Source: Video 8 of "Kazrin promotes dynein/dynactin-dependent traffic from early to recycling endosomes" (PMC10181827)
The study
The authors made kazrin knockout mouse embryonic fibroblasts (kazKO MEFs) with CRISPR-Cas9 and compared them with wild-type (WT) cells to find out what kazrin does in endocytic traffic.

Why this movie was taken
It is part of the live imaging of endosome motility. Left panel, WT; right panel, kazKO. The single grey-scale channel is Texas Red-transferrin, a fluorescent cargo taken up by cells; bright spots are endosomes loaded with it. Cells were loaded at 16 °C so that cargo accumulated in early endosomes, then rinsed and imaged immediately after adding 37 °C medium with unlabelled transferrin. Each frame is a maximum intensity projection of a spinning disk confocal Z-stack, one every 3 s for about 1.5 min. The file repeats frames (129 frames, about 30 distinct). Each panel is 42.5 × 42.5 µm (about 0.17 µm per pixel). No clock or scale bar is printed, and cell borders and nuclei are not labelled.

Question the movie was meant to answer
How do transferrin-loaded endosomes move in cells with and without kazrin, and do their movements differ?

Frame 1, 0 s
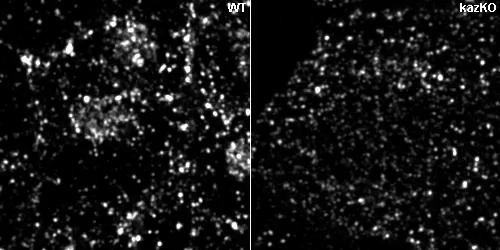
Fibroblasts take up iron-loaded transferrin on its receptor through clathrin-coated vesicles, which deliver it to early endosomes. There acidity strips off the iron, and receptor and transferrin return to the surface, either directly or through recycling endosomes near the centrosome. Dynein normally carries endosomes inward along microtubules, kinesins carry them outward, and endosomes fuse and sort cargo on the way. Cooling to 16 °C lets cargo enter but slows its onward transport, so rewarming starts a roughly synchronous wave. The unlabelled transferrin limits further labelled uptake, so the movie mainly follows endosomes already loaded. The test is whether losing kazrin changes their travel.

At this start, the two populations are already arranged differently. WT cells hold endosomes of mixed size and brightness, some gathered into dense, hazy patches, possibly juxtanuclear, and others strung in rows that may follow a microtubule track or a cell edge. The kazKO cell, with a free margin bordering empty space, holds many small, mostly dimmer endosomes scattered almost evenly, without a comparable cluster. That would fit poor inward transport or poor fusion, but differences in cell spreading or density could contribute, and one still frame cannot show motility.

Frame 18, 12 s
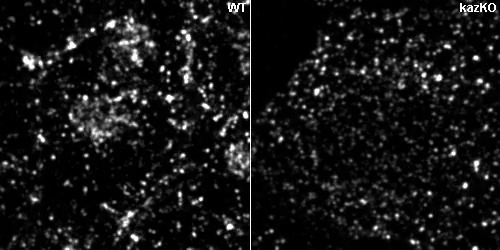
The WT cells rapidly rearrange their transferrin endosomes into linear paths as they rewarm, as expected if motors are carrying them along microtubules. Below the dense patches, scattered endosomes give way between 8 and 12 s to branching streaks and a long diagonal file, and the row at upper left becomes more continuous. Some carriers look elongated, which could be tubules pulled out by motors, or blur from endosomes moving while the Z-stack is acquired. Other bright endosomes barely move, so transport is selective or intermittent. The hazy patches persist without clear growth, so net inward delivery is not yet shown.

The kazKO endosomes also move, mostly over short distances. On the side away from the free margin, two bright endosomes close a gap of nearly 2 µm and touch by 12 s, and another bright one shifts about 1.3 µm between 6 and 12 s. Motors therefore probably still engage endosomes without kazrin. Several of the brightest stay almost in place and no comparable long file forms, which favours less frequent directed transport. It remains tentative, because the crowded, dim endosomes cannot be matched reliably at 3 s intervals.

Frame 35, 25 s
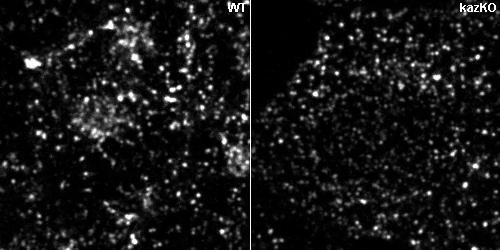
The WT cells keep reshaping and relocating their endosomes, and the linear files prove short-lived. The long diagonal file breaks up by about 19 s, as expected if carriers pass along a shared track and then disperse. Between the patches, one bright endosome advances step by step over roughly 2-3 µm, toward an elongated neighbour, and resolves into two touching spots by 25 s, possibly fission. That neighbour draws out from a compact body, and at 19 s another endosome bears thin processes that are gone by 25 s. These shapes favour motor-pulled tubules, although a fast carrier could still smear during a Z-stack. At the far end of the upper-left row, loose endosomes condense into one very bright body, consistent with clustering or fusion. The hazy patches do not grow and the central one looks slightly fainter, from cargo exit or bleaching.

The kazKO endosomes still mostly jitter, and several of the brightest hold position throughout. Yet the pair that touched at 12 s becomes a single resolved body by 25 s, so tethering or fusion can proceed without kazrin. Another bright endosome rests until about 19 s, then moves about 1.5 µm by 25 s. Any transport deficit is therefore partial: directed moves look rarer than in WT, not absent.

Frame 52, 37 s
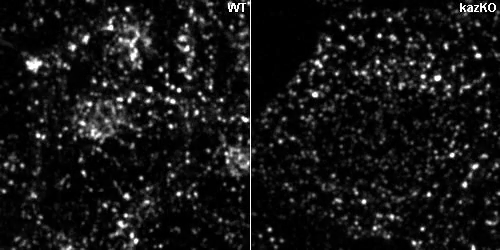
The WT cells now give the first direct hint of inward delivery. A bright endosome beside the right-hand dense patch moves about 2-3 µm toward it, stretches into a streak along its edge by 31-35 s, and resolves into aligned spots there by 37 s. Dynein hauling it along a microtubule is the likely cause if the patch is juxtanuclear, though fusion with the patch is not shown. Cargo in the upper patch gathers from haze into a bright, branching array by 33-37 s, consistent with carriers converging or with tubulation of a recycling compartment. Meanwhile the upper-left row breaks into separate bodies, while the bright mass at its end stays compact with a more uneven outline, so tight tethering and fusion both remain possible there.

The kazKO endosomes mostly stay local, and the two brightest barely move, but two others make directed runs. The one that set off at about 19 s keeps its heading and has covered about 2.7 µm by 37 s, and a second moves about 1.7 µm over the interval. Between them these runs show that sustained, probably motor-driven transport can occur without kazrin. Nearby, the merged body and a steady neighbour become linked by a short linear bridge from 28 s, so tubules or aligned carriers also form. The deficit looks partial.

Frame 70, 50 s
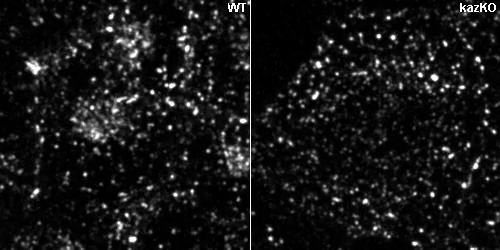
The WT cells keep pulling their endosomes into elongated and linear shapes, but few of these last. Beside the central patch, two neighbouring bright endosomes hold position while stretching into aligned rods, each about 2 µm long, by 50 s. Slow-moving bodies should not smear this way, so the rods favour motor-drawn tubules, although closely apposed endosomes remain possible. Nearby, a loose string of small endosomes closes up, and two meet by 44 s and stay touching, consistent with tethering or fusion. Along the left side, a long, thin file forms below the bright cluster, probably carriers sharing a track. Meanwhile the upper patch's branching array breaks into separate bodies, so that convergence was transient. The patches do not clearly grow.

The kazKO endosomes still mostly stay local, with the brightest shifting about 0.5 µm, but the two runners each advance about 1 µm more in the same direction. The bridge between the linked pair parts from the upper member by 46 s and remains as an arm on the lower one, while the upper member draws out away from its partner at 50 s. That is how a tubule severed near one end would look, though a passing carrier could mimic it. Another short linear element appears by 50 s, so tubulation or alignment survives without kazrin.

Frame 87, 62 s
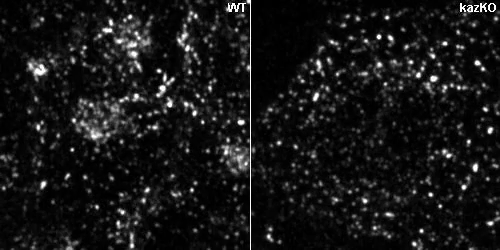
The WT cells again turn elongated endosomes into separate carriers. Beside the central patch, one of the two rods hooks by 54 s and shortens into a compact body, which bears thin side processes at 60 s. By 62 s rod and body have become a short string of spots, consistent with tubules being pulled out and then severed. Nearby, small endosomes gather around a slow-moving bright one into a branched cluster about 3-4 µm long by 62 s, probably carriers meeting where tracks cross, or tubulation. Below the left-hand file, an elongated endosome resolves at about 53 s into a bright body roughly 1.5 µm farther along and a dimmer spot left behind. The bright body then pauses, as a burst of motor activity that split the endosome would produce. The patches still do not grow.

The kazKO endosomes mostly stay within about half a micron, but the long run continues: its carrier thins into a streak and then two touching spots as it advances another 1-1.5 µm, nearly 5 µm from where it set off. The arm between the linked pair shrinks to a short segment beside the lower member while both ends hold position, so the link did not draw them together. One endosome near the free margin elongates, so shape changes persist with little net displacement.

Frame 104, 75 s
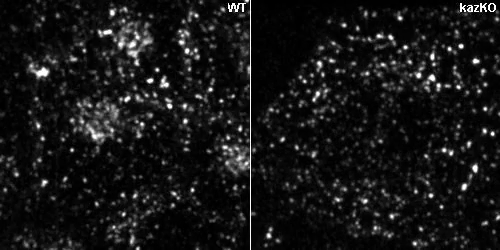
The WT cells split an endosome cluster and haul one part away. The branched cluster beside the central patch comes apart by 67 s. Its bright body then travels about 2.5 µm over the interval, mostly in two steps separated by a near-pause at 67-73 s, as motors that engage and release a microtubule would produce. Its two rod-shaped arms stay behind and draw together by 73-75 s, so separation and tethering occur side by side. Nearby, endosomes align into a curved file about 7 µm long that reaches the patch edge by 68 s, then breaks into spots by 75 s. The file may feed the patch or drain it; the patch does not grow.

The kazKO endosomes also align: near the free margin, a row about 7 µm long appears by 68 s and lasts to 75 s. The long-running endosome comes to rest by 65-68 s, about 5.4 µm from where it set off at 19 s, and then starts back. Averaging roughly 0.1 µm/s with slow spells, it looks like intermittent motor hauling followed by a switch of direction. The linked pair is bridged again from 65 s, while both ends hold position. Without kazrin, alignment and at least one long individual run survive, so what is reduced is probably how often endosomes run.

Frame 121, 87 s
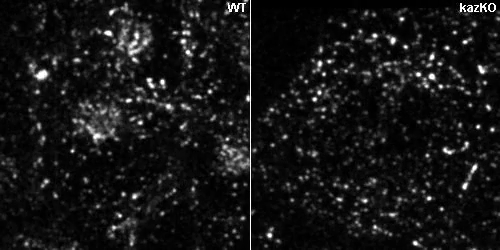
The WT cells pass cargo-loaded bodies between neighbouring endosomes. Beside the central patch, one member of a bright cluster leaves by 79 s, moves about 2 µm in all, and by 85 s touches the neighbour on the other side, where it stays. A short motor-driven move followed by tethering would explain this, though fusion is not resolved. By 87 s endosomes re-form a file roughly 7 µm long toward the patch, suggesting repeated use of a track, yet the patch still does not grow.

The kazKO endosomes now form clear tubule-like links. The linked pair becomes a continuous rod about 4 µm long, and two nearby endosomes join through a curved bridge by 87 s, while their ends barely move. Near the far side, one bright endosome holds still until 81 s, then elongates, shifts between 1.5 and 2 µm and by 87 s forms one body with a smaller neighbour, consistent with tethering or fusion. The endosome that had made the long run moves back about 1 µm, now at an angle to its earlier path, and stops. Motors therefore probably still engage endosomes without kazrin, and the movement deficit looks like rarer runs rather than lost transport. Net inward delivery remains unproven in either population.

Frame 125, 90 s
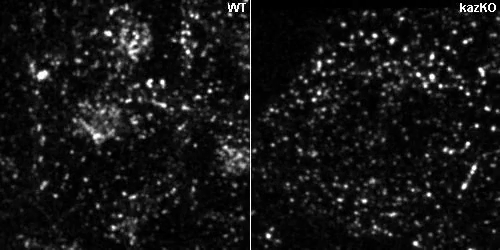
The WT cells seem to draw transferrin cargo into a tubule at the edge of the central patch. A short arm on a bright body there becomes a straight, continuous line about 4 µm long, reaching a spot that was separate at 87 s. A motor pulling membrane along a microtubule would explain this, as would carriers closing up on a shared track. The file beside the patch breaks up again, and its brightest member stretches into a rod about 2 µm long and shifts under 1 µm patchward. Below it, two endosomes meet in a curved cluster, probably by tethering.

The kazKO endosomes mostly hold position. The curved bridge breaks into spots, while the rod-like pair persists, so these links differ in stability.

By the end, both populations have formed tubules and files and made long runs: one WT endosome ends nearly 6 µm from its start, and one kazKO endosome covered 5.4 µm before turning back. Among endosomes that can be followed, the typical displacement in 25 s is about 0.55 µm in WT and 0.35 µm in kazKO. This fits kazrin making runs more frequent rather than being essential for them. The patches never clearly grew, so the uneven distribution predates filming, and net inward delivery remains unshown.

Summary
Transferrin on its receptor enters early endosomes, which motors carry along microtubules, inward mainly by dynein, while tubules sort the receptor for recycling. Rewarming after the 16 °C load releases this traffic. At 0 s the WT cells already hold dense, possibly juxtanuclear patches; the kazKO cell holds mostly small, scattered endosomes.

WT endosomes form short-lived files by 12 s, breaking up by 19-25 s. Bright bodies then move 2-3 µm in bursts and pauses, toward a patch at 28-37 s and out of a cluster at 62-75 s, and one ends nearly 6 µm from its start. Rods at 50 s and a 4 µm line at 90 s suggest tubules pulled by motors; cluster breakup at 60-67 s suggests severing or untethering.

Most bright kazKO endosomes stay local, but two merge into one resolved body by 25 s, one runs 5.4 µm from 19 to 65 s and then turns back, another runs about 3 µm at 25-53 s, and a 7 µm file appears at 68-75 s. Patches never clearly grow. Bright WT signal falls by roughly 40%, from recycling, bleaching or both, while kazKO bright signal hardly changes; unknown display scaling limits this comparison.

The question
The movie answers partly. Endosomes in both populations combine pauses with motor-like runs, but WT endosomes travel more. Among equal numbers of the brightest ones, median displacement in 25 s is about 0.55 µm in WT and 0.35 µm in kazKO, and about 9% against 4% shift more than 1.5 µm. The longest runs are similar (nearly 6 and 5.4 µm), so kazrin probably makes runs more frequent rather than being needed for a long one. The kazKO reversal needs no special regulator: opposing motors alone reverse vesicles in a purified system (PMC10662051). In other cells dynein drives most long inward movements of early endosomes (PMC3167862), so rarer runs and scattered endosomes at 0 s would fit impaired inward transport, but the movie does not show those distributions forming. In a companion movie, shifts above 1 µm in 12 s are more frequent in a kazKO cell re-expressing kazrin C (about 5%) than with GFP alone (about 2%), which supports a kazrin effect. That GFP control cell has a loose central cluster, so kazKO cells are not all evenly scattered. One field per genotype, crowded dim endosomes, 3 s sampling and unmarked nuclei limit any estimate of speed, run length or inward direction; many cells must be tracked.

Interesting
1. Two kazKO endosomes stay almost fixed while a bridge between them appears (25-28 s), parts from one end (43-46 s), shrinks to a short segment (56-62 s), spans the gap again (65 s) and becomes a rod to 90 s. A tubule may be slow to sever, or carriers may share a track. Confidence: moderate for the link, low for its cause. Test: faster super-resolution imaging with sorting nexin or EHD1 markers, plus kazrin rescue.

2. The bright WT cluster at left compacts (25 s), loosens and leaves a piece behind (40-65 s), and its main body compacts again (81-90 s) while drifting about 2.5 µm. Endosomes may tether reversibly while opposing motors pull them. Confidence: moderate for the behaviour, low for the mechanism. Test: two-colour cargo mixing, microtubule labelling and acute dynein inhibition.

3. Small endosomes fade from the middle of the kazKO cell by 75-90 s: signal there falls by about 20%, against about 4% in the zones above and below. Uniform bleaching should not spare those zones, so small carriers may recycle, fuse or leave sooner, although bleaching may still hide the dimmest. Confidence: low. Test: bleaching controls, a nuclear marker, and Rab4 and Rab11 labelling with measured transferrin release.

